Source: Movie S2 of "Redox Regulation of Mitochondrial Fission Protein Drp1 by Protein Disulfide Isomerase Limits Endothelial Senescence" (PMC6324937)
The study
The authors lower PDIA1, a thiol oxidoreductase, with siRNA in cultured human umbilical vein endothelial cells (HUVECs) and examine mitochondrial shape, mitochondrial reactive oxygen species and cell function. They also use mice for blood vessel and wound experiments.

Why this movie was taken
It is one of a pair of live recordings comparing control siRNA with PDIA1 siRNA. This one is most likely the PDIA1 siRNA cell, with Movie S1 the control; this is inferred from the order in the text, as the frames carry no label. Single panel, confocal microscopy, 100× objective. Red is TMRM (50 nM), a dye used here to show mitochondria in living cells; its uptake depends on mitochondrial membrane potential, so its brightness need not reflect shape alone. The file has 150 frames; frame interval, total duration and scale are not given.

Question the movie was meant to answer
How do the shape and connections of mitochondria behave over time in an endothelial cell treated with PDIA1 siRNA?

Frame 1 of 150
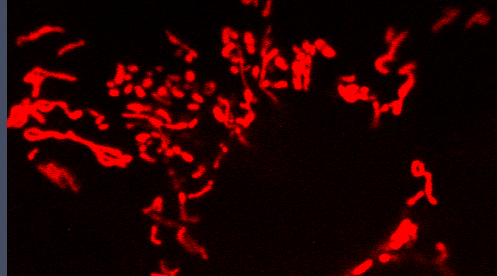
Mitochondria in this endothelial cell exist in a balance between fusion, in which mitofusins and OPA1 join the outer and inner membranes, and division, in which the GTPase Drp1 assembles around a tubule and constricts it, often where the ER crosses. Motors on microtubules carry the pieces apart or bring them together. PDIA1 reduces and rearranges protein thiols, mostly in the ER, so its loss could plausibly shift this balance by altering the redox state of a division or fusion protein; the movie tests whether the network then stays broken or keeps reconnecting.

The population is already mixed and largely fragmented. Next to the large mitochondria-free area, probably the nucleus, many mitochondria are short rods or near-spheres separated by gaps, whereas farther out one long tubule survives with looped ends, beside branched and clumped ones. A small ring lies on the nucleus's other side, a form that can arise when a tubule curls or fuses with itself, and that also appears under oxidative stress. Both spheres and tubules retain TMRM, so the fragments are still polarized, though the signal looks too saturated to rank their potentials. Some apparent breaks may be tubules leaving the confocal plane, and one frame cannot separate excess division from failed fusion.

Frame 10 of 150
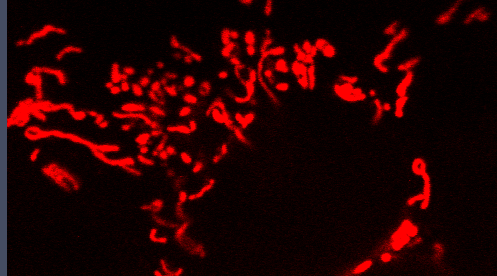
Mitochondria in this cell are still actively remodelling, but so far more contacts are lost than gained. The long peripheral tubule opens its inner looped end into a fork whose two arms slide apart. Another loop beside the nucleus opens at one side late in the interval. Both probably reflect folded or touching tubules peeling apart, perhaps pulled by microtubule motors, though division at one point on a loop would look similar.

Two connections also appear to break: a rod in the perinuclear cluster parts from the tubule it abutted, and a linked chain on the far side of the nucleus resolves into separate pieces. Drp1 scission could do this, as could separation of merely touching mitochondria or tilting out of focus. In the opposite direction, a short rod comes up against the tail of the ring-ended tubule, a contact that is not yet proof of fusion.

Most small spheres jostle without elongating and keep their TMRM, so limited joining here cannot be put down to obvious depolarization.

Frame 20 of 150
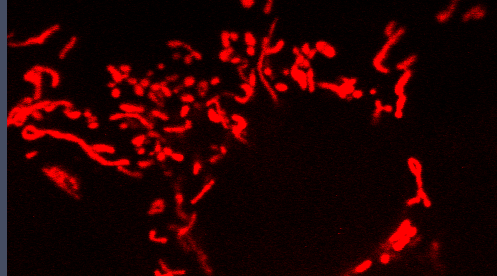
Mitochondria in this cell still make contacts as well as losing them, which tempers the earlier picture of net loss, but few contacts hold. The peripheral tubule ending near the beaded fragments meets the nearest bead midway through the interval, appears continuous with it briefly, then parts again. Transient "kiss-and-run" fusion, described in other cells, would look like this, but so would touching without membrane merger; TMRM cannot show matrix exchange. In the perinuclear cluster, an oval fragment moves against its neighbours and stays there as a two-lobed body, a better candidate for fusion.

Shape also changes without any obvious change in connectivity. A compact clump at the nuclear edge extends a thin arm toward the next cluster, probably drawn out by a microtubule motor, while the loop of the ring-ended tubule across the nucleus narrows. A small tailed body below the perinuclear cluster loses its tail and becomes ring-like, by curling or a shift in focus. Most spheres remain separate and TMRM-positive, so movement brings partners together without rebuilding a network.

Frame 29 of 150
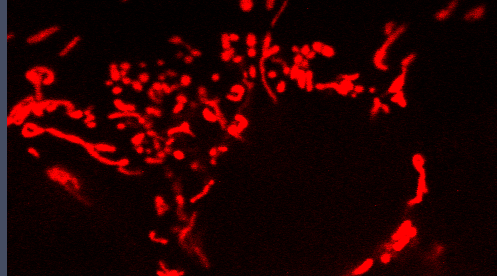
Mitochondria in this cell are now curling on themselves more than joining others. A perinuclear hook loses its visible link to the thin tubule above and bends into a nearly closed C, while a peripheral arch folds its free arm back into a ring on a stalk. These changes favour curling as one source of rings here, though whether the ends fuse is unresolved. Across the nucleus, the ring-ended tubule's loop shrinks to a solid-looking bulb, through tightening or tilting.

Tubules still break. The long thin one above the nucleus stays continuous until late, then shows a gap, a good candidate for Drp1-mediated division unless that stretch left focus. A smooth rod beside the nucleus becomes beaded, which could precede division or be reversible pearling.

Another rod gains a third point late, probably pulled by a motor or touching a neighbour. Most fragments stay separate and TMRM-positive, so no broad depolarization accompanies the remodelling.

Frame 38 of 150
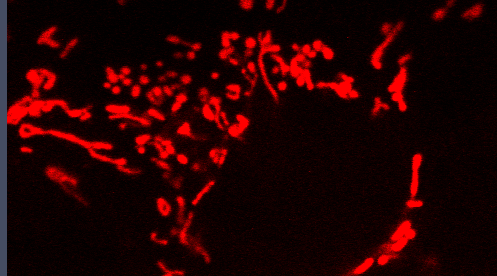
Mitochondria in this cell keep bending and regrouping, but curling still does not clearly seal them. The peripheral arch noted as a ring on a stalk swings its free arm outward and reopens, so its ends probably touched without fusing. The small body below the perinuclear cluster, ring-like earlier but solid at the start of this interval, becomes hollow again; a form that comes and goes like this suggests tilting or reversible curling rather than a sealed ring. Nearby, at the nuclear edge, separate beads gather into one looped body, a fusion candidate that could also be close packing.

The gap in the long tubule above the nucleus persists and widens as the upper piece recedes, which strengthens the case for division, although focus drift remains possible. Across the nucleus, the bulb-ended tubule straightens late and its foot resolves into a crosswise rod, barely attached, so the contact there may never have been a stable fusion. The three-pointed rod pulls in an arm, as a transient tug would allow. The fragments remain TMRM-positive, and no continuous network re-forms.

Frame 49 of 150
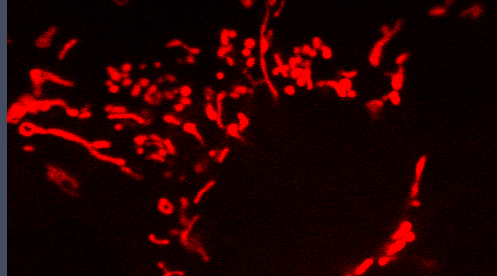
Mitochondria in this cell are now gaining contacts through thin tubules, rather than the spheres joining one another. The long tubule above the nucleus extends away from the nucleus in steps until it is continuous again to the edge of view. This weakens my earlier case for lasting division: it either re-fused, grew back or returned to focus. Beside it, a faint branched mitochondrion pushes out a side arm that lengthens until it reaches the long tubule. In other cells kinesin motors pull out such tubules, and the tips can fuse where they land; here only contact is shown.

In the perinuclear cluster, the triangular body dims, reappears as a spindle touching a rod, then parts as a bulb with a tail. The dimming looks like movement out of focus rather than lost potential, since signal returns with a new outline. A looped body at the nuclear edge opens into a rod and a bead, favouring close packing over fusion. Most spheres stay separate.

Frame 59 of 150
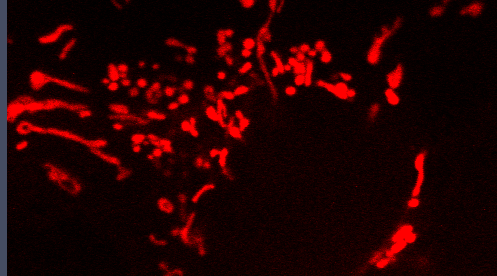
Mitochondria in this cell are now stretching and branching at their tips while separation continues at their sides. In the periphery, the bulb-ended mitochondrion draws its tail steadily toward the nucleus and loses the stalk joining its head to the neighbouring thick tubule, as one-ended pulling by a microtubule motor might do. The ring-ended tubule's foot splays into a short fork, either by branching or by meeting a crossing fragment. Near the nucleus, the tailed bulb becomes three-lobed and a neighbouring rod turns T-shaped, so compact fragments are still deformable.

Across the nucleus, a knobbed mitochondrion resolves into two bodies with a gap, a candidate for division, while a beaded rod smooths into a tubule with a terminal bead, which suits reversible pearling.

The side arm no longer clearly reaches the long tubule, so that contact was probably transient. A late focus shift is likely, because one rod vanishes abruptly and several others dim together; I would not read that as depolarization.

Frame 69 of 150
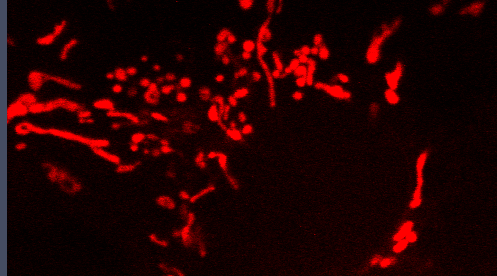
Mitochondria in this cell are now mostly loosening their clusters, while a few tubules lengthen without rebuilding the network. Across the nucleus, the elongated clump sheds its lower end: a waist appears midway, then a clear gap that persists, which suits either division or close-packed neighbours sliding apart. Just above it, the terminal bead blends into its tubule, so that constriction was probably reversible pearling rather than a cut in progress. A perinuclear group of beads spreads into an open circle of separate bodies.

The T-shaped rod draws a tail along the nuclear edge and becomes a long hook, probably by motor pulling. The foot of the ring-ended tubule resolves into a separate crosswise rod, so the earlier fork was more likely a contact than a branch.

The three-lobed body rounds up and fades to a diffuse patch. Moving out of focus is likeliest, but local depolarization remains possible; most neighbours keep their TMRM.

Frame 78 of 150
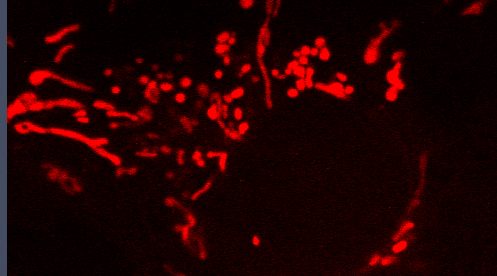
Mitochondria in this cell begin to lose membrane potential, while contacts still form and loosen. The far-side tubule loses most of its TMRM between two successive frames at the very end, along its whole length, leaving a ghost of the same outline while the clump just below stays bright. That fits depolarization of one electrical unit better than focus. Slightly earlier, the small rod beside the peripheral ring-ended tubule and some peripheral beads fade within a few frames. The TMRM signal over the nucleus has about doubled since the start, while the ground outside the cell has barely changed, as dye leaking from mitochondria would produce.

Below the perinuclear cluster, an oval fragment stretches into an arm about midway and stays joined to the branched body beneath it, a fusion candidate, though TMRM cannot show matrix mixing. The crosswise rod swings into line with the peripheral tubule, then turns away, another brief contact. The hook's tail shortens, probably as its tether or motor pull is released. A diffuse patch, probably the faded three-lobed body, brightens into a Y and blurs again, by focus or by a change in potential.

A small TMRM-positive body enters over the nuclear area and advances steadily, perhaps a mitochondrion transported above or below the nucleus.

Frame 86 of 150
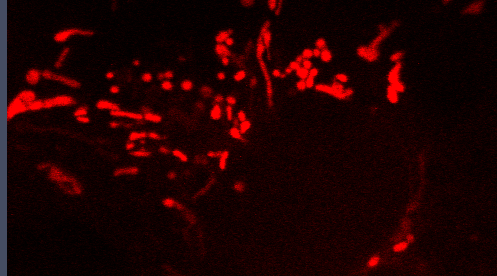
A second long mitochondrion now loses its membrane potential after the far-side tubule, which stays a ghost. The peripheral ring-ended tubule halves its TMRM in one frame, along its whole length, and is a faint ghost by the next, early in the interval. Its ring and fork hold their outline as it dims, while adjacent mitochondria stay bright, so depolarization fits better than lost focus. The near-simultaneous loss suggests one electrically continuous unit. The crosswise rod at its foot dims only briefly, supporting a separate body. Pore opening or oxidative stress could be the cause, but neither is measured. Across the nucleus, the upper body of the clump below the far-side tubule also fades midway, while the one against it stays bright.

Below the perinuclear cluster, the branched body fades late while the oval that had joined it stays bright. The two therefore do not share a potential now, which weakens the fusion candidate unless they divided first.

The peripheral bulb dims late and a notch separates it from its tail, a division candidate. A curved body near the ghost's inner end brightens, by repolarizing or entering focus. The rod along the nuclear edge dims, recovers and dims again in place, perhaps a flicker in potential. The small body over the nuclear area slows and blurs.

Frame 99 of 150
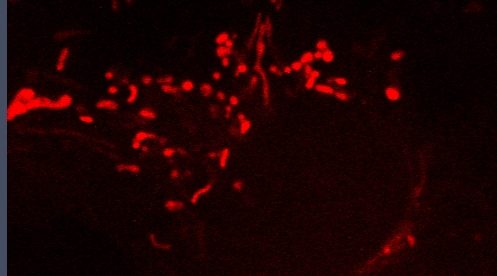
Mitochondria in this cell are now losing membrane potential one after another, so the earlier abrupt depolarization was not isolated. A rod in the perinuclear cluster loses its signal early while the rods at its ends stay bright. The peripheral bulb and tail then fade together midway, and the tailed mitochondrion farther out drops late to a ghost with the same outline beside a still-bright rod. Because intact neighbours adjoin each loss, general bleaching or focus drift fits poorly. Pore opening or oxidative stress is plausible, but illumination with TMRM can itself trigger it.

The bulb and tail losing signal together argues against my division candidate; they probably remained electrically coupled.

Some losses reverse: a curved mitochondrion at the nuclear edge brightens, dims and brightens again almost in place, probably a potential flicker. Another curved rod appears among the spheres, by repolarizing or entering focus. The elongated clump beyond the nucleus is reduced to two bright spheres around a dim middle, so some apparent fragmentation is really loss of TMRM.

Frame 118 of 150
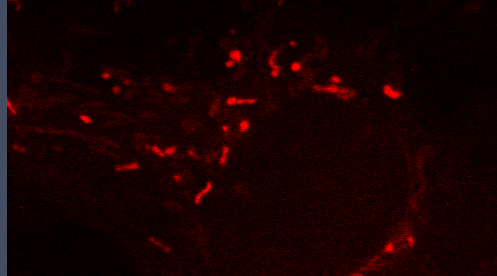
Mitochondrial depolarization is now spreading through much of this cell, so "most keep their TMRM" no longer holds. The largest mitochondrion, the thick peripheral one, stays bright for nearly half the interval, then its lobes and arm drop together, within one frame, to a diffuse ghost. That fits one electrical unit, while the short rod beside it remains bright. The oval body below the perinuclear cluster drops in the same frame although it lies far off, by chance or through a shared stress. The long tubule above the nucleus instead fails in steps, its nuclear end first and its two upper arms much later, one just before the other, so it was probably several electrically separate mitochondria lying in line. Much of the adjoining bead cluster also fades early.

Some mitochondria recover or flicker: a faint branched one above the cluster brightens briefly, and a bean-shaped body appears where the far-side sphere had faded, by repolarization or replacement. Rods along the nuclear edge hold their signal throughout, and TMRM over the nucleus has more than doubled since the start; both argue against simple bleaching. Light-induced pore opening or oxidative stress remains plausible. The sparser population is therefore mainly lost TMRM, not further division.

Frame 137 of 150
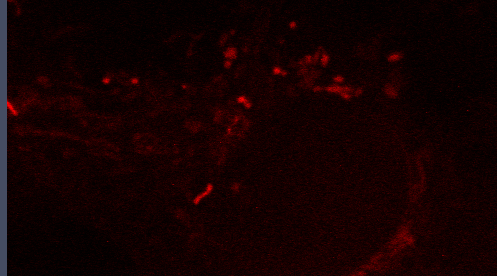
Depolarization now reaches mitochondria that had seemed resistant, so only a scattered minority remains strongly TMRM-positive. The oval body at the nuclear edge drops abruptly early on, and its place is taken by a wider, diffuse patch, possibly a swollen mitochondrion as pore opening would produce, or the ghosts of several packed neighbours. The small bead beside it goes past midway and the rod below it only late, so even close neighbours fail independently. The two bright spots left in the far-side clump are lost early, one a few frames after the other, and the crosswise rod at the foot of the peripheral tubule drops within one frame at about the same time.

The headed rod loses its head first while its shaft stays bright. This suggests two electrically separate bodies, or a division completed before the loss, and the shaft later shortens to a two-lobed remnant.

Some mitochondria still recover: the curved rod farther along the nucleus dims midway and then regains its signal in place, something bleaching cannot do, though bleaching or dye leaving the cell may add to the gradual fading elsewhere. The long tubule in the periphery persists as a ghost, so losing potential has not visibly broken it up. Connectivity is now hard to judge from TMRM.

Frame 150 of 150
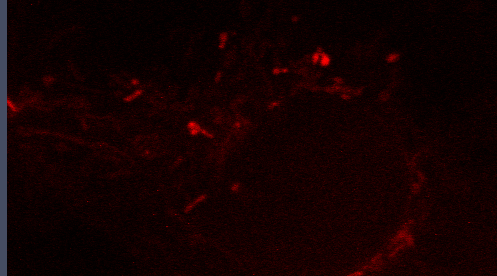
Mitochondria in this cell are now flickering between low and high potential, so the TMRM-positive minority keeps changing membership rather than being a fixed resistant set. The two-lobed remnant of the headed rod loses its signal early. A tailed body then brightens over about three frames where only a faint patch had been; its head and tail rise together, as expected of one electrical unit repolarizing. A pair of bodies above the nucleus brightens, dims and brightens again in place, probably true flicker. The rod lying along the nucleus below them flares and then fades, and the faint branched mitochondrion above the cluster flares for a few frames.

The curved rod shrinks to faint spots and returns as a straighter rod, by recovery or replacement. Reversible pore opening or oxidative bursts could drive these swings, with imaging light a possible trigger.

No continuous network re-forms by the end. The fragmentation present from the start fits the presumed PDIA1 loss, but this cell alone cannot attribute it, or the depolarization, to PDIA1.

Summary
Mitochondria in this endothelial cell remodel first and then lose membrane potential. Fusion and Drp1-driven division are known to set their connectivity, while microtubule motors move them; none of these proteins is labelled here. By frame 1 the population was already largely fragmented, with short rods and spheres around the presumed nucleus and longer tubules mainly toward the periphery. Through about frame 70, mitochondria bent, curled into rings, extended arms and touched neighbours, but most contacts loosened and no continuous network formed. Spheres and tubules both still held bright TMRM, though the saturated signal would hide a partial fall, and TMRM over the nucleus was already rising.

The first clear losses came at frames 74–80: a small peripheral rod, then the far-side tubule within one frame (77 to 78), then the long ring-ended tubule (78 to 80), each leaving a ghost or nothing. Other mitochondria followed individually through frame 137, while some flickered back up to frame 150. Nuclear TMRM more than doubled by about frame 117 while the ground outside the cell stayed flat, so dye leaving mitochondria explains the loss better than bleaching, which may still contribute late. Reversible pore opening, oxidative stress or illumination damage could be the cause. Real durations are unknown because the frame interval is not given.

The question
The movie answers the question partly. In this presumed PDIA1-siRNA cell, mitochondria stay mostly short and separate, yet they are mobile and deformable. Frames 1, 29 and 69 show this best: spheres persist, rings open and close, and tubules coexist with fragments. Contacts are mostly brief. Even the arm that joined an oval to a branched body by frame 78 did not keep them electrically united: the branched body lost its TMRM at frames 83–85 while the oval stayed bright. Focus changes also mimic breaks. After about frame 86, dye loss makes connectivity hard to judge, so the sparse pattern in frames 99 and 150 is not further fragmentation.

In Movie S1, the presumed control, mitochondria are long, branched tubules through most of the recording. Connected pieces there are, on a length-weighted average, about four to thirteen times longer over frames 1–75, although crowding and overlap inflate this. The control also loses TMRM in single mitochondria, including a long perinuclear tubule at about frames 126–128, but mostly later, and many of its mitochondria remain bright at the end. Shape therefore differs in the expected direction from the first frame, and depolarization is not unique to this cell. With one unlabelled cell on each side, neither difference can be assigned to PDIA1, and excess division cannot be told from failed fusion.

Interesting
1. Mitochondria depolarize as separate units. The far-side and ring-ended tubules fail along their whole length within one or two frames, whereas the long tubule above the nucleus fails in steps (frames 100–114), so apparent continuity may hide electrical boundaries. Confidence is fairly high for the first and moderate for the second. Pair TMRM with a potential-independent matrix marker and photoactivate matrix GFP to test continuity.

2. Some mitochondria regain TMRM in place, notably the rod along the nuclear edge (dim at frame 87, bright at 94, dim at 95, bright at 96, while the rod beside it stays steady) and the pair above the nucleus (frames 142–150). Simple bleaching cannot do this. In TMRM-loaded mouse myotubes, illumination itself induces such flickers and cyclosporin A nearly abolishes them (PMC4244163), and in heart cells laser light on TMRM is treated as the source of the oxidants that open the pore (PMC9146742). Losses in both movies fit a shared light stress, perhaps met earlier by the presumed PDIA1-depleted cell. Confidence is moderate. Use z-stacks with a matrix reference and a mitochondrial ROS sensor, vary laser dose, add cyclosporin A, and compare time to first loss in many cells of both siRNAs to see whether PDIA1 loss sensitizes mitochondria.

3. Depolarized tubules largely keep their outlines (ring-ended tubule, frames 80–150; far-side tubule, frames 78–150), so potential loss does not promptly fragment them here. In osteosarcoma cells, a low enough potential breaks up the network through OMA1, which cleaves the fusion protein OPA1, together with DRP1 (PMC5346411). Confidence is moderate; follow the matrix marker longer and assay OPA1 processing.

